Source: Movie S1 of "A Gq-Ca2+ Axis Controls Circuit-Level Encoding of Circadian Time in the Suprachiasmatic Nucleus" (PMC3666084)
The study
The authors culture slices of the mouse suprachiasmatic nucleus (SCN), the brain's circadian pacemaker, deliver light-emitting and fluorescent reporters with viruses, and film them over long periods to study how cytosolic signals relate to the clock-gene feedback loops.

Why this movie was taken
It is part of the basic description of one reporter in untreated tissue. A wild-type organotypic SCN slice, prepared from a mouse pup 4 to 6 days old, was transduced with a lentivirus carrying firefly luciferase under a minimal promoter with two Ca2+/cAMP-responsive elements (CREs) and no other regulatory sequences. Only some cells are transduced. Bioluminescence was recorded by CCD camera and is shown in a single panel in a "magenta hot" colour scale: black is low signal, magenta higher, white highest. Brighter means more CRE-driven luciferase activity. No drug treatment is described for this movie. There is no printed clock or scale bar in the frames supplied; the frame interval and scale are not given for this movie.

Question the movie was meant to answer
Where in the slice is CRE reporter signal found, and does it change over time, in single cells and across the slice?

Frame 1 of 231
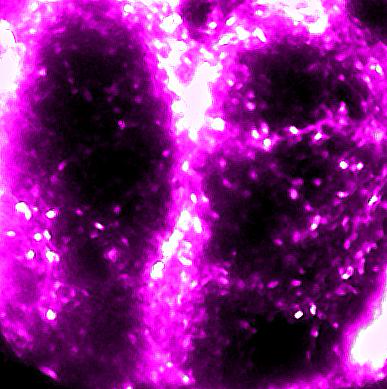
The suprachiasmatic nucleus is a pair of densely packed clusters of mostly GABAergic neurons flanking the third ventricle. From other work, each neuron runs a Per/Cry feedback loop, and neuropeptides such as VIP help to synchronise the population. Electrical activity and receptor signalling raise Ca2+ and cAMP, kinases phosphorylate CREB, and CREB acts at CREs, including those in the *Per* genes, so cytosolic signals feed into the clock. This reporter isolates that step: two CREs on a minimal promoter drive luciferase, whose light follows pathway activity with a lag for transcription, translation and enzyme turnover. The movie asks whether this output changes over time, and whether cells change together.

At the start, CRE-driven output is very uneven. The tissue along the midline and around the slice margins glows strongly, saturating in places, while two broad flanking territories, probably the nuclei themselves, are largely dim. Within them, scattered cell-sized spots already express luciferase strongly, so the pathway can drive the reporter there. The dim territories could be near the trough of a rhythm, or could simply contain few transduced cells; glia may contribute to the surrounding glow. One frame cannot separate these possibilities, but a later coordinated rise would favour the first.

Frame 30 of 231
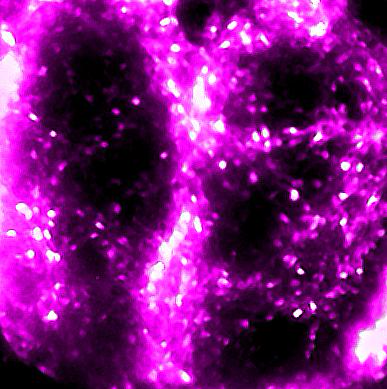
Transduced cells in the dim territories on both sides of the midline are switching up CRE-driven output. Signal sags to a low a little past the middle of the interval, then climbs through the rest of it. Cells that were faint become bright spots in the lateral part of both territories; one of these is more richly sown with active cells, while in the other the lateral cluster and the glow beyond it recover strongly and fewer cells appear further in. The lower midline also rises from its low. This is probably Ca2+/cAMP signalling acting through CREB, with the reporter's lag smoothing the rise over many frames.

The rise is not shared by all tissue. One initially bright cell in the more active territory fades as its neighbours brighten, and the upper midline and upper slice margins fall throughout, losing much of their saturated glow and leaving separate bright cells. These opposing changes argue against a simple gain shift, though sharper focus could help resolve the spots. They may reflect different phases, or a fading early response to culture handling around the upper midline. The darkest cores barely change, so sparse transduction or weak expression remains likely there. A rhythm needs a later fall and return.

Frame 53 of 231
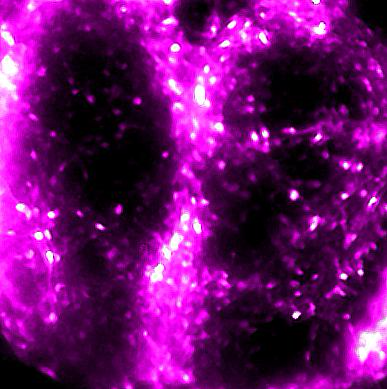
CRE-driven output is now falling in many transduced cells, supplying the decline that a rhythm needs, though not yet the return. The lower midline first brightens further, then loses much of its saturated glow. In both flanking territories the diffuse signal and many cell-sized spots fade gradually, mainly over the later part of the interval, while the slice margins dim too. Probably Ca2+/cAMP drive onto CREB has dropped, so new luciferase no longer replaces what is degraded; enzyme turnover would make the fall smooth and place it after the signalling decline itself.

Cells do not follow one time course. In the more active territory, one weak cell brightens early and stays bright, while a spot lower down nearly disappears. In the opposite territory, a few cells hold or gain signal as others fade. Substrate loss or a gain change alone would not explain this mixture, which suggests a broadly shared fall with differing cell phases or amplitudes. The darkest cores remain dark.

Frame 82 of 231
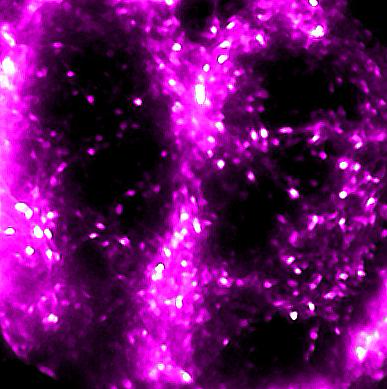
CRE-driven output now makes the return that a rhythm needed. In the territory with more active cells, the decline runs on to a low roughly halfway through the interval, then many cells brighten steadily, especially laterally. A prominent cell near its centre dims and recovers in place, so the same cell has re-engaged its reporter, which loss of luciferin or cell death would not allow. Probably Ca2+/cAMP drive onto CREB has risen again and new luciferase outpaces turnover. If the cycle is circadian, the roughly 50 frames between dim phases would represent about a day, but the movie has no clock to confirm this.

Timing still differs between cells. One cell nearer the midline brightens while most neighbours are at their low, whereas an elongated lateral cell fades and recovers only partly. In the opposite territory, several new spots appear as others dim.

The bright surround is not uniform either. The lower midline and the margin beside the opposite territory stay bright but dip and recover with the cells, so strong expression there does not hide the rhythm. The upper midline and upper margins instead keep losing light as the rest recovers, which sets them apart from the main cycle.

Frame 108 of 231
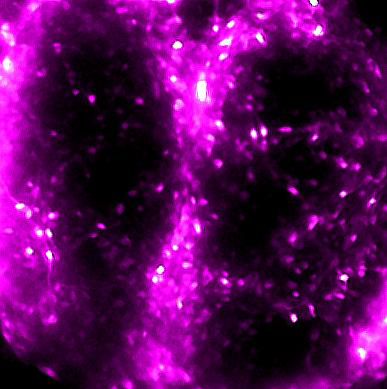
CRE-driven output is turning down for a second time, so the modulation now repeats. In the territory with more active cells, transduced cells stay near their high early on, then fade smoothly over the rest of the interval. The prominent central cell that recovered earlier dims again in place, as do lateral neighbours and two cells nearer the midline. Probably Ca2+/cAMP drive onto CREB has fallen and luciferase turnover again outpaces synthesis. The decline had not clearly bottomed out by the last frame, and its timing fits the roughly 50-frame cycle proposed earlier.

The phase spread persists. One lower lateral cell brightens to saturation as its neighbours fade and is still bright at the end. In the opposite territory several spots fade or vanish, while one near the midline strengthens. The lower midline loses many of its bright cells, but the strongest upper midline source stays saturated. Tonic expression there therefore does not preclude a decline elsewhere along the midline.

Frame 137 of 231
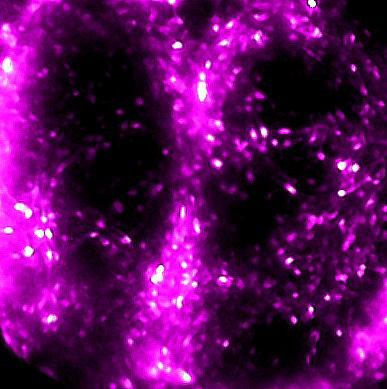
CRE-driven output reaches another low and then climbs again, giving a further return at close to the earlier spacing. In the more active territory, cells bottom out over roughly the first third of the interval, brighten fastest around the middle, then level off near a high. The prominent central cell recovers once more, and a lateral pair rises to saturation. Renewed Ca2+/cAMP drive onto CREB is the probable cause, with rapid luciferase synthesis giving way to a balance with turnover. Such recurrence without treatment favours an internally generated rhythm.

The lower midline and the margin beside the opposite territory rise too, many cells becoming distinct. The glow of the upper midline and upper margins, which had held level during the previous decline, falls instead, the upper margins by about a fifth. That diffuse signal therefore runs roughly opposite to the main cycle.

The lower lateral cell that peaked during its neighbours' decline now fades as they brighten, suggesting a real phase difference. In the opposite territory, a few lower cells strengthen while a bright upper one fades; the darkest cores stay silent.

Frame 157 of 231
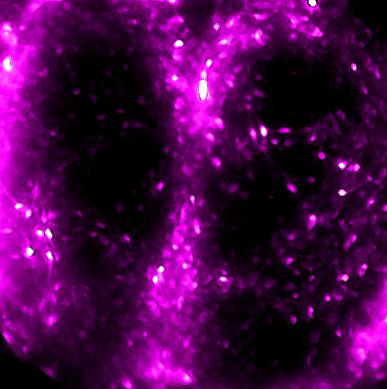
CRE-driven output is turning down for a third time, again roughly 50 frames after the previous decline, so the untreated slice keeps its rhythm. Transduced cells hold near their high briefly, then dim progressively without clearly reaching a low. The lower midline changes most: many saturated cells sink into the surrounding glow, and its brightest pair shrinks. The prominent central cell in the more active territory and much of the lateral population fade too, as does a row of cells in the opposite territory. Probably Ca2+/cAMP drive onto CREB has already fallen, and luciferase turnover sets this slow decline.

A few cells run against it. One beside the midline and another at the tip of its lower part brighten as neighbours dim, as does a lower lateral cell, consistent with different phases. The strongest upper midline source stays saturated, so any modulation there is hidden. Some bright lateral cells have thin processes, probably filled with cytosolic luciferase, which suggests neurons but does not exclude glia.

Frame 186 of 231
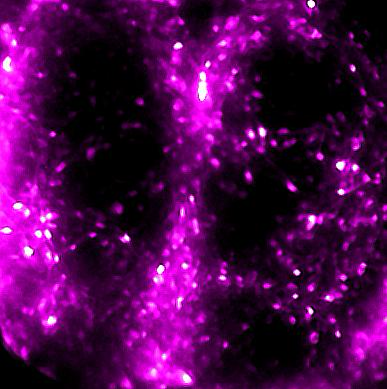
CRE-driven output passes through another low and returns to a high, giving another turn of the cycle at the same roughly 50-frame spacing. Transduced cells are dimmest about a quarter of the way into the interval, climb fastest through its middle, then level off. Probably Ca2+/cAMP drive onto CREB has risen and new luciferase has outpaced turnover. Resolved cells recover strongly, so the rhythm itself is not a fading culture response. The slice as a whole, however, peaks roughly a sixth below its previous high, so background light is running down underneath the cycle, perhaps through weaker expression or less available luciferin.

The lower midline, much of the lateral population and the opposite territory participate. In the latter, a cell rises from faint to saturated and a thin, beaded process becomes clearly traceable beside it, probably a neurite filled with luciferase. Several cells emerge in its upper part, so some of that darkness reflected low expression; the deepest cores stay silent.

Timing still varies: of two adjacent lower midline cells, one brightens while its partner fades. The lower slice margin beside the more active territory and the glow along the upper margins dim as most cells rise.

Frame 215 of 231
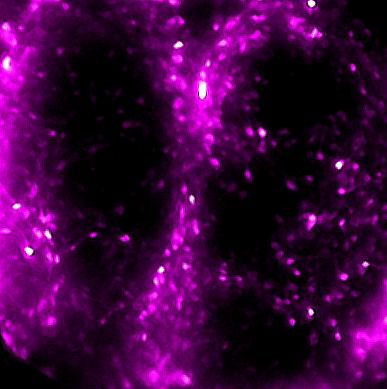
CRE-driven output is turning down for a fourth time, about 50 frames after the last decline, so the untreated slice keeps its period. Resolved cells have also kept most of their swing, but the overall light they ride on has run down, and the slice is now the dimmest it has been. Transduced cells dim slightly at first, then more clearly from about a third of the way through. The lower midline, much of the lateral population and the recently saturated cell in the opposite territory all fade. Probably Ca2+/cAMP drive onto CREB has fallen and existing luciferase is being turned over. The upper midline source keeps a saturated body but loses its upper part, probably an adjoining cell, so modulation there is not entirely hidden.

The lower slice margin beside the more active territory stops falling and holds nearly level as most cells decline, and the upper margin glow rises slightly before slipping back. Both are weak, diffuse changes, so they suggest opposite timing without showing which cells produce it. Several cells along the lower midline's edge and a lower lateral cell also brighten. The beaded process stays traceable as its neighbouring cell fades, so it may belong to another cell.

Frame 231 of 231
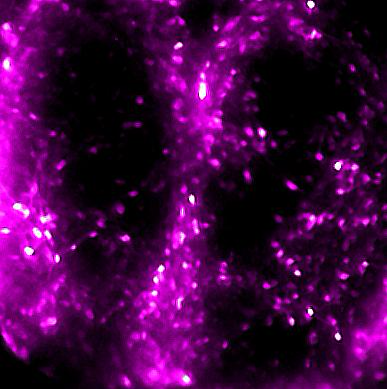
CRE-driven output leaves its latest low and climbs again as the movie ends, so the roughly 50-frame rhythm persists across the recording. Transduced cells stay dim for the first few frames, then rise steadily with no clear plateau yet. Lateral cells of the opposite territory respond strongly, several reaching saturation, while the lower midline and many lateral cells of the more active territory also brighten. Probably renewed Ca2+/cAMP drive onto CREB has again pushed luciferase synthesis above turnover.

The upper tissue again does not join in. Glow along the upper margins and upper midline dims as the rest rises, the margins repeating their roughly opposite timing, although the brightest upper midline source changes little. The lower slice margin beside the more active territory also loses some light, but it has declined through most of the movie, so this alone is weak evidence of opposite phase. One lateral cell of the more active territory loses its saturated signal.

The cell beside the beaded process brightens together with the nearest bead, making a shared origin plausible again, though farther beads hold steady. The deepest cores remain mostly dark throughout, probably reflecting sparse transduction or weak expression.

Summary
SCN neurons couple a Per/Cry feedback loop to cytosolic Ca2+ and cAMP, which act through CREB on CREs, including those in *Per* genes. Here two CREs drive luciferase, so the light follows that pathway with a lag for synthesis and turnover. In other work, Ca2+ and cAMP peak before CRE-driven transcription, whose rhythm needs neuronal firing (PMC4065364). The frames do not show Ca2+, cAMP or CREB directly.

Transduced cells in the flanking territories, probably the two nuclei, and in the lower midline rise and fall together. Highs fall near frames 36, 87, 136 and 186, lows near 17, 66, 115, 163 and 213, and a final rise is under way at 231. The spacing is about 50 frames. The study's Ca2+ and bioluminescence movie repeats about every 48 frames, with a reported Ca2+ period near 24 hours, so 50 frames is about a day if the frame intervals match. Individual cells recover in place, which argues for renewed expression in living cells. Beneath the rhythm the whole slice dims: its fourth peak is over 40% below its first, although resolved cells keep most of their swing.

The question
The movie answers this largely. CRE-driven signal is mosaic: strongest along the midline and some slice margins, present in scattered cells of both flanking territories, and weak in their deepest cores. This pattern broadly persists while the margins and upper midline lose most of their glow. Sparse transduction prevents it from mapping pathway activity.

The signal does change over time. About 70% of resolved cells below the uppermost third vary with this cycle, most with similar timing but with a spread of phases and amplitudes. Lateral cells peak about 3 to 6 frames before the lower midline. The upper midline and margins lack this shared regional rise. The movie cannot establish a 24-hour period without a clock, and saturation hides some modulation.

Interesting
1. The diffuse glow of the upper margins, and more weakly the upper midline, runs opposite to the main rhythm, with highs or plateaus near frames 66, 114, 163 and 209. It could come from tissue outside the SCN or from astrocytes, whose Ca2+ rhythm is opposite to that of neurons (PMC5376383). The pattern repeats over four cycles, but the swing is only about 5 to 10%, and most rhythmic cells resolved there follow the common phase, so scattered light or image processing could contribute. Confidence in the cause is low. Unprocessed traces and co-recorded neuronal and astrocytic reporters would test this.

2. The upper midline loses about a third of its signal between frames 1 and 53, keeps falling and never recovers; the lower margin beside the more active territory declines similarly. Ventricular or glial cells may have responded to slicing, culture or transduction. The loss is clear, but the cause is a guess; luciferin depletion, which can alter reporter output (PMC5117186), or a focus change could contribute. Delayed recording starts and a constitutive luciferase control would help.

3. A thin, beaded process in the less active territory is faint around frame 30 and clear from about 167 to 231. The small bodies along it rise and fall, one of them through several cycles, so it may join small somata as well as varicosities of a luciferase-filled neurite. Confidence is low about which cell owns it. Sparse co-labelling with a membrane marker would settle that.

